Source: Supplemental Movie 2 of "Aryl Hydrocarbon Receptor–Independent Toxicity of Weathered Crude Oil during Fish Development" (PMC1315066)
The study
The authors expose zebrafish embryos to single polycyclic aromatic hydrocarbons or to weathered Alaska North Slope crude oil, and test what the aryl hydrocarbon receptor pathway does in the response.

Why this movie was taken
It is part of the basic description of embryos kept in water that has run through oil-coated gravel. Live video microscopy in transmitted light; no fluorescent marker. Four panels: left, control embryos in clean gravel effluent (CGE-exposed); right, embryos in oiled gravel effluent (OGE-exposed); top, 36 hours post-fertilization (hpf); bottom, 64 hpf at higher magnification. Anterior is left, dorsal at top. Arrowheads mark atrium (A) and ventricle (V). Embryos are wild-type AB strain; exposure began at 4-8 hpf. Ages are given as the equivalent at 28.5°C. Each panel is a short live clip, not a time-lapse between the two ages. Frame interval and scale are not stated.

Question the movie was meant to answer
How do the movement and form of the heart chambers, and the blood flow, compare between oil-exposed and control embryos at each age?

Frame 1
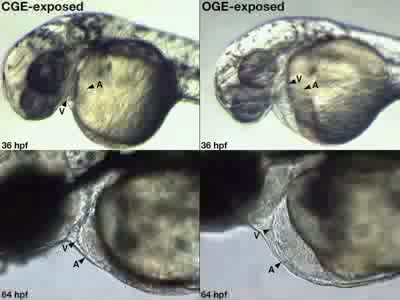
The embryonic zebrafish heart is a two-chambered pump set between the head and the yolk. Blood crosses the yolk into the atrium, passes to the ventricle, and leaves toward the gill arches and aorta. Pacemaker cells at the inflow start each beat, and the signal slows between the chambers so that the atrium empties before the ventricle contracts. Around 36 hpf the straight heart tube is normally looping, bringing the chambers side by side. Because embryos this small get oxygen largely by diffusion, they can survive a failing heart, so defects can be watched live. The clips test whether oil compounds alter beating, chamber form or flow.

In this frame, the control hearts fit closely between head and yolk at both ages. The oil-exposed embryo already appears to have a wider clear space in front of the yolk at 36 hpf. By 64 hpf its pericardial sac bulges and the yolk's front edge is pushed back, consistent with pericardial edema. Fluid probably builds up because weak pumping impairs its clearance, though leaky vessels or faulty water balance could contribute. Head and eye are present in both 36 hpf embryos, arguing against gross developmental arrest. One still cannot show rhythm, contractility or flow.

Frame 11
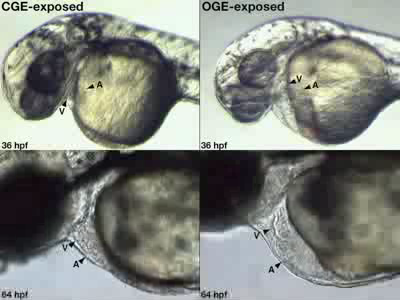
All four hearts are beating, but blood crosses the yolk visibly only in the 36 hpf control. There, a band slanting over the front of the yolk flickers from frame to frame, about ten times more than the yolk behind it, probably red cells streaming through the yolk veins to the atrium. The oil-exposed 36 hpf heart moves rhythmically beside its ventricle arrowhead, at nearly the control's pace (a beat every 4.3 and 4.15 frames), yet its yolk is still and a reddish patch stays low on the front, possibly pooled red cells. So the muscle contracts but probably drives little flow.

At 64 hpf, the control heart holds a granular mass, probably blood cells, that changes outline repeatedly while the yolk edge and body wall hold still. The oil-exposed ventricle narrows to a sharply outlined loop with a rounded end about three times, widening between. The sac around it stays swollen, so the edema is a standing volume of fluid, not a phase of the beat. Wall motion alone cannot establish output.

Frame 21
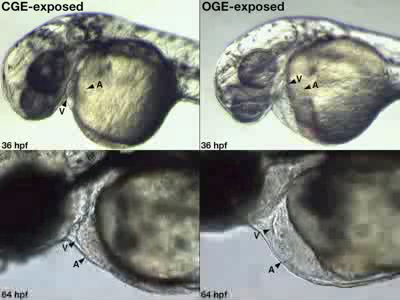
The oil-exposed heart at 64 hpf beats steadily: its ventricle narrows and widens nearly three times, about once every 3.7 frames. Cardiac muscle therefore shortens and relaxes regularly, while the swollen sac and displaced yolk edge hold still, so these beats do not visibly shift the edema. The control chambers also keep moving, but in a tightly packed space.

The chambers' arrangement differs too. The ventricle and atrium arrowheads lie about twice as far apart along the oil-exposed heart as in the control, suggesting a more drawn-out, less compactly looped heart, if the magnifications match. In other zebrafish studies, weak or irregular beating and edema can disturb looping; here edema might stretch the heart, or poor looping might come first.

At 36 hpf both hearts keep beating. The control yolk still carries its flickering band of probable blood flow; the oil-exposed yolk does not, and its reddish patch stays put. Pooled red cells upstream of a weakly pumping heart would explain both, though no single cell can be followed.

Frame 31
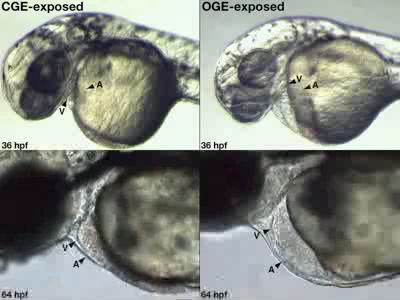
The control heart at 64 hpf carries blood throughout. The granular mass beside the ventricle arrowhead is there from the start, tightening into a rimmed oval and spreading again, as chambers that fill and empty would do. Its turn to a reddish tone partway through comes as a square block in one frame, so it is a coding update and does not show blood arriving; the tone itself fits haemoglobin. The chambers overlap in side view, so the mass could lie in either one.

The oil-exposed heart makes nearly three more beats. It is not empty: between ventricle and yolk, toward the atrium arrowhead, lies granular tissue faintly redder than the edema fluid beside it, probably a stretched atrium holding some blood cells. The ventricle's lumen looks clearer, and no compact mass passes into it. Blood may enter the atrium yet be poorly moved on, although focus and compression could hide small transfers.

At 36 hpf both hearts beat, while probable blood flow flickers across the control yolk alone.

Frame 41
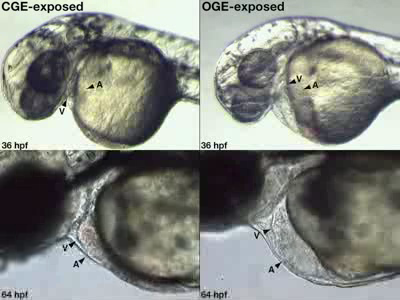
The control heart at 64 hpf is probably passing blood from atrium to ventricle. Early on, the reddish, granular blood forms a long wedge along the yolk from the ventricle arrowhead toward the atrium arrowhead. It shortens and lengthens more than once, and ends as a compact, rounded mass beside the ventricle arrowhead, with the tissue nearer the atrium greyer. An atrium squeezing its red cells into a relaxed ventricle would do this, helped by the side-by-side chambers of a looped heart. Overlap of the chambers and compression leave the exact path and timing uncertain.

The oil-exposed ventricle beats about three times, each time narrowing to a sharp-edged loop for two or three frames and widening again, with no long pause. Granular tissue along its yolk side, probably the atrium, shifts texture but does not gather into a rounded mass in the ventricle. Contraction may therefore move few red cells, although plasma could still flow unseen. The swollen sac does not change.

At 36 hpf both hearts beat. Only the control yolk shows streaming, and the oil-exposed yolk keeps its reddish patch.

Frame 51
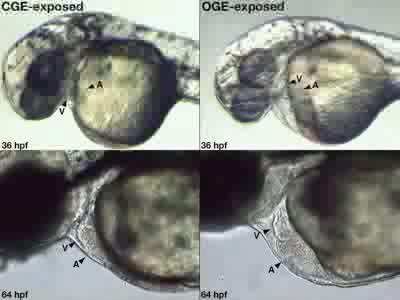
The control heart at 64 hpf refills and empties again, which supports rhythmic filling rather than a single passage of blood. The compact red-cell mass beside the ventricle arrowhead lengthens along the yolk toward the atrium arrowhead, then shortens again and ends rounded. Venous return filling the atrium, followed by atrial contraction into the ventricle, would explain this, though the chambers overlap.

The final greying is not evidence that red cells left: image coding redraws the whole picture at that moment, and the patch on the oil-exposed 36 hpf yolk fades with it. The same redraw shows a pinkish, granular area along the yolk side of the oil-exposed 64 hpf heart, next to clear edema fluid. Its atrium therefore probably does hold blood cells.

The oil-exposed ventricle starts wide, narrows about three times and ends narrow, within an unchanged edema. No cell mass visibly gathers inside it, so effective transport remains doubtful. At 36 hpf both hearts keep beating, and flow flickers over the control yolk far more than over the oil-exposed one.

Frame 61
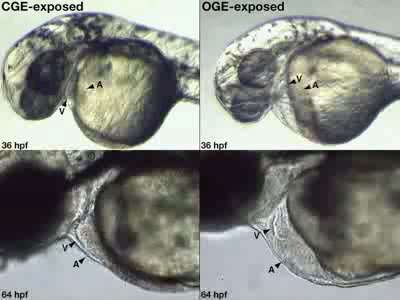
The control heart at 64 hpf keeps filling and emptying: the granular mass beside the ventricle arrowhead lengthens toward the atrium arrowhead and rounds up more than once. A chamber loaded with blood cells and then squeezed would do this. The repeat supports a regular pump, although overlapping chambers still hide which one is seen at each phase.

The oil-exposed heart also keeps time, its ventricle narrowing about once every 3.7 frames, roughly three beats here. It ends as closely spaced, nearly parallel lines, so the ventricle is probably narrow at this phase, with little room for blood. The pinkish, granular tissue between it and the yolk is probably the atrium holding some blood cells, but no compact mass passes forward. Since this heart beats regularly too, weak filling or ejection explains the difference better than arrest or dropped beats.

The edema is unchanged. At 36 hpf both hearts beat, with streaming visible only over the control yolk.

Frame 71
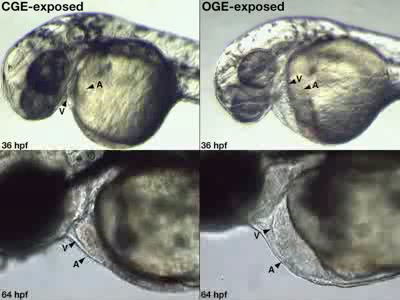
The control heart at 64 hpf goes through repeated rounds of loading and emptying. Its granular blood mass rounds up beside the ventricle arrowhead, spreads back along the yolk toward the atrium arrowhead, then gathers into a sharply bounded oval with a clear rim. The oval is probably a ventricle full of red cells inside its thin muscular wall, just after the atrium has squeezed; chamber overlap keeps this tentative.

The oil-exposed ventricle widens from the narrow state that opens the interval, then narrows and widens twice more, ending broad. The narrowing is therefore a phase of the beat, not a permanent collapse. The muscle relaxes and the wall moves outward, yet no dense red-cell mass appears inside, so the chamber may refill mostly with plasma or with little blood at all. Some blood cells probably lie upstream, in the granular tissue along the yolk.

The edema persists. Both 36 hpf hearts keep beating; blood probably streams over the control yolk, while the oil-exposed yolk is still and its patch stays put.

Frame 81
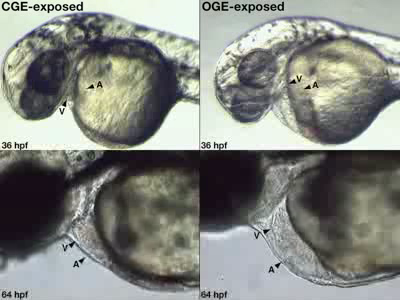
Both 64 hpf hearts keep a steady beat, and nothing here shows the oil-exposed one pausing. Its ventricle narrows and widens nearly three times, and tissue on its yolk side, probably atrium, follows the same rhythm, so there is no sign of dropped beats or of impulses failing to reach the ventricle. The control's granular blood mass gathers into a compact oval beside the ventricle arrowhead and spreads toward the atrium arrowhead more than once, ending broad, as a chamber reloading from the veins would. Its motion repeats about every 2.4 frames, but 4.8 fits almost as well, because two overlapping chambers move in one beat; which heart is faster therefore cannot be settled.

The clearer difference is in what each beat moves: no compact red-cell mass enters the exposed ventricle. In zebrafish, crude oil is reported to weaken contraction with only mild slowing [PMC4674699], which fits.

The edema persists. At 36 hpf both hearts beat at similar rates, but only the control yolk shows probable blood flow.

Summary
The embryonic zebrafish heart fills from the yolk veins, and its atrium loads the ventricle, which ejects toward the gill arches. At 36 hpf both hearts beat, at nearly the same pace. In the control, a band across the front of the yolk flickers continuously, probably red cells streaming toward the atrium. The oil-exposed yolk shows no such band, a reddish patch stays low on its front, and a wider clear space lies ahead of it. At 64 hpf (a separate clip), the control heart sits tightly between head and yolk. Its granular blood mass repeatedly lengthens toward the atrium arrowhead, then gathers beside the ventricle arrowhead, as expected of rhythmic loading and emptying. The oil-exposed heart lies drawn out in a swollen sac that keeps its shape. Its ventricle narrows and widens steadily, and granular tissue along the yolk is probably a stretched atrium with some blood cells, but no compact mass passes into the ventricle. Weak filling or ejection probably underlies this, and poor pumping and edema may reinforce each other. The movie cannot show which came first.

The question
The movie answers largely. At 36 hpf both hearts beat (every 4.15 frames in the control, 4.3 in the exposed), but probable blood flow over the yolk is seen only in the control. In the study's separate 39 hpf clips, the same yolk flicker is present in a control and absent in an oil-exposed embryo labelled as having no circulation, although its heart moves. At 64 hpf, form differs clearly: pericardial edema and an elongated, apparently poorly looped exposed heart. That heart beats every 3.7 frames, about 22 times in the movie, with no dropped beats seen. The control's motion repeats at 2.4 frames or twice that, so the two rates cannot be ranked. The failure therefore looks like one of moving blood, not of rhythm, with the caution that one embryo per condition is shown and compression hides small movements.

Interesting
1. Fluid may gather by 36 hpf, since the oil-exposed embryo has the wider space ahead of its yolk while its heart still beats. Weak pumping could start it, or fluid balance could fail independently. I am moderately confident of the space, not the cause. Compare hourly heart imaging and sac volume with embryos made beatless by *tnnt2a* knockdown.

2. Red cells are probably held upstream: at 36 hpf the heart beats, but the exposed yolk shows no streaming and keeps a reddish patch, and at 64 hpf granular tissue by the atrium does not visibly feed the ventricle. Pooling, or fewer red cells, could explain this. Confidence is moderate, because these may be different embryos. Count and track *gata1*:DsRed cells, with o-dianisidine staining for haemoglobin.

3. The oil-exposed eye looks paler than the control's at 36 hpf. This could mean slightly delayed development or reduced melanin. Confidence is low, because lighting differs between panels and some oil-exposed eyes in the 39 hpf clips are dark. Measure melanin and stage many siblings under matched illumination.

